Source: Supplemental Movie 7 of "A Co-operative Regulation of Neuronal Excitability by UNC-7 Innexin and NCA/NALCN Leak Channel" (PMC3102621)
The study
Innexins form gap junctions between neighbouring cells and may also work as unpaired hemichannels. The authors use mutants, transgenes, electrophysiology and behaviour to ask how UNC-7 acts in the worm's nervous system.

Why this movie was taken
It belongs to a set comparing the movement of unc-7 mutants given different forms of UNC-7. The animal carries unc-7(e5), a null allele; loss of unc-7 was already known to disturb sinusoidal locomotion. Here a pan-neuronal promoter drives Cys-less UNC-7, in which all four extracellular cysteines are changed to alanine, a change predicted to prevent gap junction formation without much affecting hemichannels. Companion movies show unc-7(e5) with wild-type UNC-7 or with the single mutant C191A. One panel, apparently plain transmitted light, one worm, probably on a culture plate; colours report no marker. Age, frame interval and scale are not given; many of the 749 frames are repeats (about 187 distinct).

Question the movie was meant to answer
How does an unc-7 null animal expressing Cys-less UNC-7 in its neurons move, and what body postures does it adopt?

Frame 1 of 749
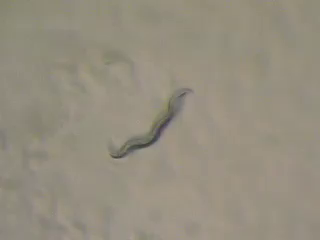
The system is the locomotor circuit of one C. elegans, read out through its body shape. Premotor interneurons drive cholinergic motor neurons that contract body-wall muscle on one side, while GABAergic motor neurons relax the opposite side. Alternating dorsal and ventral bends travelling along the body push the worm over the agar, forward or backward depending on which interneurons dominate. In other work, UNC-7 electrically couples command interneurons to motor neurons, and losing it leaves worms kinked and uncoordinated.

This animal has no native UNC-7, and its neurons instead carry the Cys-less form. Innexin hemichannels are thought to need the extracellular cysteines to dock across the gap between cells, so this form should leave mainly unpaired hemichannels. The movie asks whether those are enough to restore a smooth travelling wave.

At this moment the muscles hold several alternating bends along the body, so dorsal and ventral contraction is already patterned rather than locked on one side. The bends are shallow and uneven through the midbody, and one tapered end hooks back sharply, its tip faint, perhaps because it was moving during the exposure. I cannot yet tell head from tail. A single posture does not show whether these bends propagate, so rescue remains open.

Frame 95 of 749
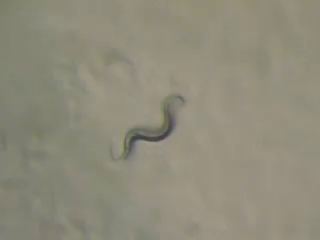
The motor circuit is deepening the bends it already had, with very little travel over the agar. Body-wall muscle pulls the shallow midbody curves into a strong S, bringing the two ends closer together while the main bends keep roughly their places. The slender end gains length beyond its hook and the opposite end draws in, hinting at a slight backward slide, but I see no full wave running along the body.

That opposite end curls, straightens and curls again, much more freely than the trunk, so it is probably the head, which has its own motor neurons. The whip-like end is then probably the tail: its tip stays faint throughout, so thinness explains it better than the motion blur I suggested.

Alternating contraction clearly works in this animal; what looks weak is passing it along the body. Without UNC-7 coupling, forward and backward drive might be poorly balanced, but an ordinary pause could look similar.

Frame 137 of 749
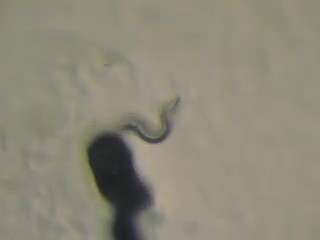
The worm's trunk is at rest until the experimenter's pick reaches the tail, a mechanical prod that tests whether the circuit can be driven into forward movement. Body-wall muscle holds the same S, with no travelling wave, while the head alone uncurls and straightens. The head begins this before contact, so it looks like spontaneous head motor activity rather than a touch response.

Once the pick arrives, the posterior body swings sharply out of its old line and the midbody bend tightens. The pick may simply be pushing or lifting the tail, which is now blurred and partly hidden, though active withdrawal could contribute. The head gains no ground, so I see no forward run yet.

In wild-type worms, posterior touch neurons excite forward command interneurons such as PVC and AVB. The next moments should show whether that drive becomes a propagating wave here. The stillness before touch fits either a pause or weak forward drive.

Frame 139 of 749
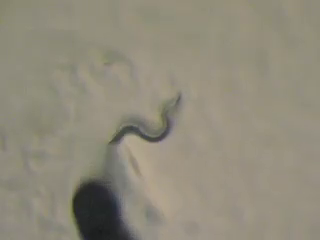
The worm's posterior is released from the prod, and its body wave has not yet started to travel. As the pick draws back, the previously obscured tail region appears as a dark, pointed segment angled toward the pick, completing one more bend behind the midbody. Much of this change is probably uncovering or passive recoil, though posterior muscle may also be contracting. The midbody bends keep nearly the same places and the head tip advances only marginally, so the posterior is changing shape without yet driving the worm forward.

This weakens active withdrawal as the reason for the earlier swing and favours the pick having displaced the tail. It does not show a failed touch response: the interval is very short, and command and motor neurons may still be recruiting muscle. The exposed tail also looks sharp and dark, so thinness alone may not explain its earlier faint tip, unless the finest part is still hidden in the pick's shadow.

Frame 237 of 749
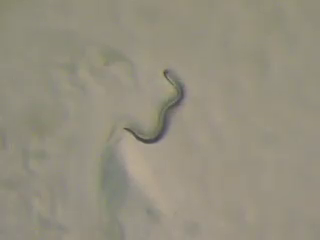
The touched worm does run forward, but the run stalls and turns into a short backward slide. At first the slender end leaves its contact point and is drawn up toward the midbody bend, while the opposite end pushes ahead and folds into a new deep bend, supporting head and tail as assigned. The old midbody bend barely shifts on the agar while the trunk threads through it, so the contraction is passing tailward along the body. I earlier treated bends fixed in place as a sign of weak propagation; that holds only when the body is not sliding through them.

The advance then slows and stops. Later the tail slides back out behind the midbody bend, and the head-side segment shortens and straightens.

The prod probably engaged AVB-driven B motor neurons, with AVA-driven A motor neurons then taking over. In other work, UNC-7 coupling between AVA and A neurons restrains backward drive; its loss could explain the stall, although wild-type worms also reverse briefly.

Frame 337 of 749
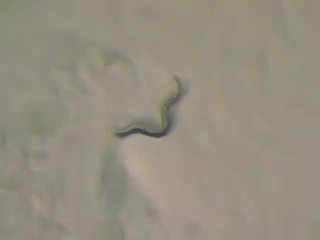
The worm's backward slide fades into near-standstill, and its muscles then deepen bends without carrying the body away. The tail first pushes slightly farther back and the neck straightens, as expected if A motor neurons still lead. The tail then stops, while a shallow posterior bend grows behind the midbody bend, which tightens. Later the head and neck curl, drawing the anterior end closer to the trunk. The worm gains bends and compactness but little distance.

The head flicks one way, straightens, pauses and curls the other way while the tail stays put, so its motor circuit remains active and poorly coupled to travel.

In other work, unc-7 mutants kink when forward and backward motor neuron output is nearly equal, and a similar balance could stall this worm. Unpaired hemichannels would then not be replacing the lost coupling. Resistance from disturbed agar at the tail, or an ordinary pause, could also contribute.

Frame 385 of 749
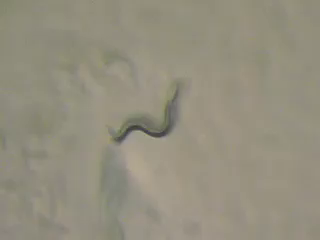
The worm resumes a slow backward slide, so the balanced forward and backward drive I suggested was at most temporary. Posterior muscle deepens the shallow bend behind the midbody, and the tail then hooks into a new bend of opposite sign. Meanwhile the neck loses its curve and the head-to-midbody segment shortens a little, while the main midbody bend hardly shifts on the agar. Length lost in front and gained behind suggests the body is threading tailward through that bend, rather than only curling its tail.

A bend newly formed at the tail fits A motor neurons driven by AVA, since in wild-type worms reversal waves start posteriorly and travel headward. I do not yet see this one reach the head.

The head uncurls first, and its tip fades, briefly darkens and fades again, perhaps tilting off the agar. The neurons can still pattern alternating bends, but progress is slow, so hemichannel-only UNC-7 shows no clear rescue here.

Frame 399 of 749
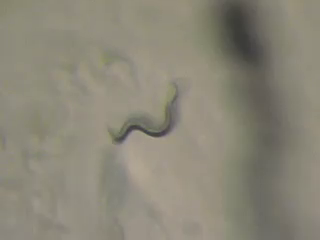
The worm's trunk has come to rest again, so the slow backward slide pauses and the new tail bend has not travelled headward. Posterior and midbody muscle hold the same alternating bends in the same places, which suggests tonic contraction rather than a wave passing between segments. If A motor neurons were driving a reversal, that drive has faded or is too weak to continue, although this interval is short.

Only the head moves: it stays extended at first, then its tip bends over and the neck curves slightly with it. Head motor neurons are probably acting largely on their own, as in the earlier head flicks.

The experimenter's pick then sweeps in, blurred because it is above the focal plane, and ends up beyond the head without visible contact. The head bend began before the pick appeared, so it is unlikely to be a response to it. The posture just before any new prod is therefore bent but stationary.

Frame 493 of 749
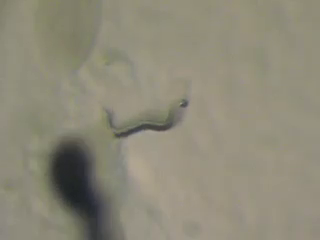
The worm resumes its slow reversal before the second prod. The tail lengthens beyond the posterior bend while the neck and head are drawn toward the midbody. That bend stays nearly fixed on the agar as more of the body threads back through it, so relative to the body it has moved headward. I said this bend had not travelled; it now does, which fits weak but continuing AVA-driven A motor neuron output. The midbody bends flatten, so the wave stays uneven in amplitude. Meanwhile the head coils tightly, again out of step with the trunk.

The pick then reaches the tail, apparently shifting the posterior toward the midbody; it partly springs back and sharpens its bend as the pick lifts. The head opens its coil around contact, perhaps by chance, given its earlier spontaneous uncurling, or through touch-driven recruitment. Backward lengthening stops, but the trunk has not begun a forward run. Touch may have interrupted reverse drive without yet establishing a B motor neuron wave.

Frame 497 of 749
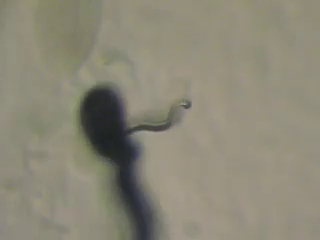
The worm's tail and posterior bend receive another prod before any forward run has begun, so its touch circuit is being stimulated again from a nearly stationary state. The trunk holds its shape as the pick comes down toward the agar, then the midbody crest flattens slightly once the pick covers the posterior. That timing suits a mechanical push, though early muscle recruitment by touch neurons such as PLM, through PVC and AVB, could add to it.

The head tip edges outward and hooks a little further, beginning before the pick covers the tail, so at least part of this is probably ongoing head motor activity or a late effect of the previous prod. The neck bend stays nearly in place and no new bend travels along the visible trunk. With the posterior hidden, I cannot tell whether it is withdrawing, and so soon after contact the lack of a run is not evidence of a failed response.

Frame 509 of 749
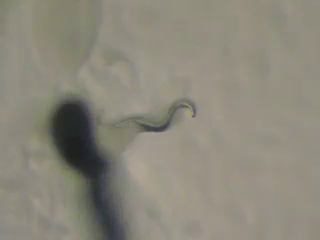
The touched worm now begins to move forward, which the previous note could not yet show. The head pushes outward while the pick still presses on the posterior, then keeps extending and arches over into a deep new bend as the pick withdraws. Because this continues after the pushing stops, mechanical shove alone does not explain it. The bend behind the neck stays almost fixed on the agar as the body ahead of it lengthens, suggesting that the trunk is threading forward through it.

Touch neurons have probably recruited B motor neurons through PVC and AVB, as in wild-type worms, so Cys-less UNC-7 does not prevent a forward response. Independent head bending could still contribute.

The uncovered tail trails nearly straight behind a shallow posterior bend, so wave amplitude remains uneven. Agar or liquid drawn up by the pick may blur the tail's outline, and I cannot yet confirm that the tail is following the head.

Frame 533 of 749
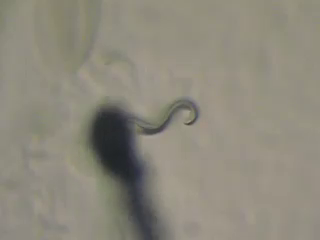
The worm keeps moving forward after the prod, and the tail now follows, which I could not confirm before. With the pick withdrawn, the tail tip is steadily drawn toward the posterior bend, away from a faint fixed mark on the agar, while the head slides farther around its deep arc. The midbody trough and posterior crest hardly shift on the plate, so the body is threading through them and the bends are passing tailward along it. That fits B motor neurons still sustaining a wave without pushing.

The run is slow, and its bends are uneven: the head arc tightens into a hook that turns back toward the trunk, while the posterior bend stays shallow. The head therefore gains little outward distance, perhaps because head motor drive exceeds what the trunk receives.

The pick then returns and covers the tail. Tail advance and head curling began before this approach, so they cannot be responses to it. Cys-less UNC-7 permits propagation, but not clearly normal vigour.

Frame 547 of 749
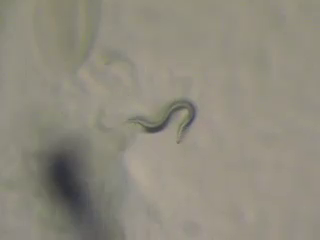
The prodded worm continues its forward run, and its head opens the tight hook that had limited its outward progress. The head keeps its hook when the pick first settles over the tail, starts to uncurl while contact continues, then extends down the far side of the neck arc as the pick lifts. The arc and midbody trough barely shift on the agar, yet the length of body ahead of the arc grows by roughly a tenth of the worm. Uncurling alone would not lengthen that stretch, so the anterior trunk is threading forward through the arc. The tail reappears closer to the posterior bend than it lay just before the pick covered it, so it has probably followed, although its faint tip makes that distance uncertain.

The run was already under way before contact. Touch neurons may be reinforcing B motor neuron output through PVC and AVB, but the earlier drive could simply be continuing, and a push from the pick could contribute.

The tail hardly advances once it is uncovered. Cys-less UNC-7 therefore permits a short forward run here, but a sustained one is not yet shown.

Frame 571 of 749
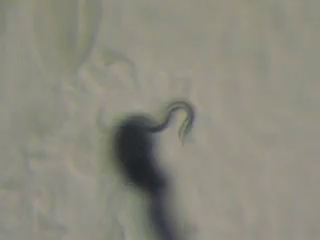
The worm does not sustain its forward run: once the pick leaves, the trunk comes to rest. The neck arc, midbody trough and posterior bend keep their shape and place on the agar, and the tail is not drawn in, so no clear wave is passing along the body. Touch-evoked B motor neuron drive has probably faded, leaving muscle holding a fixed posture.

Only the head stays active. Its tip gradually swings outward, away from the trunk, beginning before the pick returns, so head motor neurons are probably acting independently again.

The pick then crosses the neck and head and stops over the tail, but it stays blurred while the worm is sharp, so it is hovering above the agar and no touch is evident. The trunk does not shift beneath it, which fits an animal that has not been contacted rather than one failing to respond. In this animal, hemichannel-only UNC-7 permits brief runs, but forward drive again lapses quickly, though wild-type worms also pause.

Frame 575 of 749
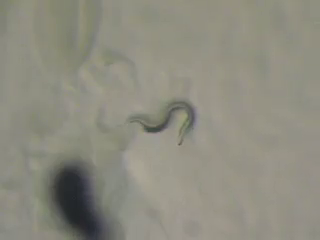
The worm's trunk stays still as the hovering pick moves off its tail. The neck arc and midbody trough keep their places on the agar. The tail, once uncovered, lies just behind the shallow posterior bend and neither advances nor recoils, as expected if the pick passed above it without pressing. The pick remains blurred throughout while the worm is in focus, so this was probably a near miss rather than a prod.

Only the head tip moves, bending slightly back toward the trunk and darkening. This small change is probably continued independent head motor activity, because no bend follows it down the neck.

Without clear contact there is no reason to expect touch neurons to have recruited PVC, AVB and B motor neurons. The stillness therefore says nothing about whether this animal can answer touch, and cannot be blamed on the Cys-less UNC-7 or on habituation.

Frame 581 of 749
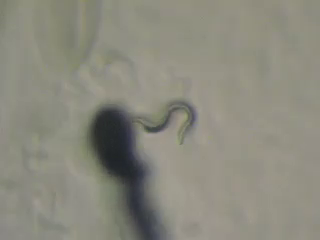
The worm's trunk stays at rest while the pick moves away and returns toward the tail, with no forward or backward wave. The neck arc, midbody trough and shallow posterior bend keep their shape and their places on the agar, and the tail is not drawn in while it is visible. Body-wall muscle is therefore probably holding this posture tonically, with neither B nor A motor neuron output strong enough to move the body.

The head tip loses its dark spot and shifts very slightly outward, largely undoing its last small bend; this is too slight to count as a response.

The pick reaches the tail tip only at the end, still blurred and without displacing the posterior, so touch neurons have probably not been stimulated yet. The stillness is best read as the pause that followed the last run, before any new prod, and not as a weak answer to touch.

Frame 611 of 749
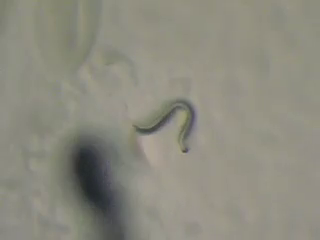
The worm's trunk does not start a forward run through two passes of the pick over its tail, but its posterior changes shape abruptly as the second one ends. After the first pass the tail is briefly uncovered and lies where it did before, so that pass either missed or evoked nothing yet. The second is firmer: the pick sharpens into focus against the agar and covers the tail for longer. Throughout, the neck arc and midbody trough stay nearly in place, and the head tip only inches outward and darkens. On release, the trough flattens and shifts tailward, the segment up to the neck straightens, and the shallow posterior bend is gone, leaving the tail just beyond the trough. The head reaches slightly farther, with its tip hooked outward.

These changes would suit the start of forward travel, with B motor neurons passing a bend tailward and the last bend running off the tail. However, because the jump coincides with the pick lifting, and a film of liquid or softened agar seems to trail from the tail, capillary drag may have straightened the posterior passively. The small head extension leans toward some active drive, but it could be independent head motor activity. Continued advance without contact would be needed to call this a touch response.

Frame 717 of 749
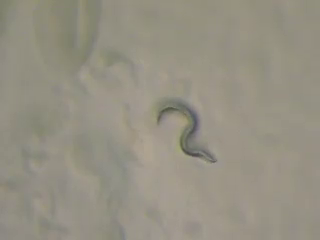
The worm runs forward after the pick has gone, so the shape change I thought might be drag from the pick was probably the start of a real touch response. Its tail is drawn away from the contact site while the head pushes out and adds a new bend beyond the old neck arc. That arc shifts only slightly tailward on the agar, and the former midbody trough runs off the tail, as expected if B motor neurons carry a wave along the whole body.

The run soon fades. The tail nearly stops, and muscle deepens the two remaining bends into a compact S. The head curls, then uncurls and swings back, while the tail wavers and hooks with no clear net travel. Forward drive has probably lapsed, leaving tonic bending and independent head activity.

The fine tail tip, briefly visible during the run, favours a thin tail. In this animal, Cys-less UNC-7 permits touch-evoked propagation but not sustained travel here, though wild-type worms also pause.

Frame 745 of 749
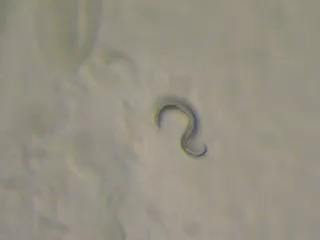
The worm ends the sequence with its forward run over and its body possibly beginning another slow backward slide. The tail tip lengthens a little along its arc while the large posterior bend and the bend near the neck hardly move on the agar. That could mean weak AVA-driven A motor neuron output, but the shift is small and the tail may simply be curling more.

The head does most of the moving. It starts nearly straight, then bends steadily toward the trunk and closes into a hook continuous with the neck bend. Head motor neurons are probably contracting muscle on one side, with no pick contact to evoke it, and this would also draw the anterior end inward without any reversal.

Across the movie, this animal makes alternating bends and brief touch-evoked runs, then stalls with a curling head. In this one worm, Cys-less UNC-7 shows no clear restoration of sustained sinusoidal travel; judging partial rescue needs the companion movies and untransformed unc-7 animals.

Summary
In *C. elegans*, command interneurons drive motor neurons that bend the body in alternating dorsal and ventral curves. A curve passing tailward moves the worm forward, and one passing headward moves it backward. This worm could make alternating bends throughout, but rarely kept them travelling. Before touch (frames 1–127) it deepened its bends almost in place, with a slight backward slide. After a tail prod (129–139) it ran forward about a third of a body length (to about 207), then slid slowly backward, almost stalling by 337. Slow reversal resumed, paused and resumed again, ending by about 453–465 and totalling roughly half a body length since 207. Further prods (467–543) accompanied a second slow forward run, in which the tail followed the head through bends fixed on the agar. The run had lapsed by about 555, leaving only the head active; the pick then hovered over the tail without clear contact (567–581). After a firm prod (595–607) the worm ran forward without contact, then settled into a deep, compact S (to 745). Touch probably recruited B motor neurons through PVC and AVB, and A motor neurons probably drove the reversals, but no neuron was recorded.

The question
The movie answers this for one animal. The worm moves slowly and intermittently. Unprompted, it mostly pauses, curls its head or slides backward, and clear forward runs, each no more than about a third of a body length, appear only with tail prods. Its postures range from several shallow, uneven bends (1) through a deepened S (95) and a hooked neck arc (575) to two deep bends (745). In the companion movies, a wild-type worm advances in regular waves without being touched, and an *unc-7(e5)* worm given wild-type UNC-7 travels more than a body length after a prod. Two untransformed *unc-7(e5)* worms move only a short way after prods; one then stalls, curls its head and slides back, much as here, while the other coils into a tight ring. A C191A worm also advances only part of a body length and stalls. Cys-less UNC-7 therefore shows no clear restoration of sustained travel. That fits unpaired hemichannels being insufficient, but one or two worms per genotype cannot exclude partial rescue, and neither Cys-less UNC-7 expression nor loss of gap junctions is visible here.

The touch responses need care. In other work, UNC-7 is itself needed in touch neurons, and Cys-less UNC-7 placed there restores gentle-touch responses to *unc-7(e5)* worms (PMC7010410). Here the prod may thus be sensed well while its motor output still fails, but untransformed worms also moved after prods, so the response cannot be credited to the transgene.

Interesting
1. The head flicks, curls and uncurls while the trunk stays still (337, 399, 563). Worms lacking premotor interneurons, which resemble "kinker" mutants, show the same head oscillation that does not pass down the body (PMC5780044), so head circuits here may fail to recruit trunk motor neurons. The observation is firm, the cause uncertain. Curvature tracking with calcium imaging of head and B motor neurons, against wild-type and *unc-7* animals, would test it.

2. Unprompted travel is mostly slow and backward, while forward runs follow touch. In other work, AVA–A gap junctions damp the A motor neurons' own rhythm, and the tail neuron DA9 oscillates strongly without UNC-7 (PMC5780044). If hemichannels cannot replace that coupling, reversal may win unless touch adds forward drive. Confidence is moderate, since earlier handling could matter. Imaging AVA, AVB and DA9, or silencing A motor neurons, would test whether forward travel improves.

3. The worm changes from several shallow bends (1) to two deep ones (745). Tonic muscle contraction may follow when a wave stalls, or agar disturbed by the pick may alter its posture. The change is clear, the explanation a guess. Tracking wavelength and muscle calcium on fresh agar, using optogenetic touch-neuron stimulation instead of a pick, would separate these.

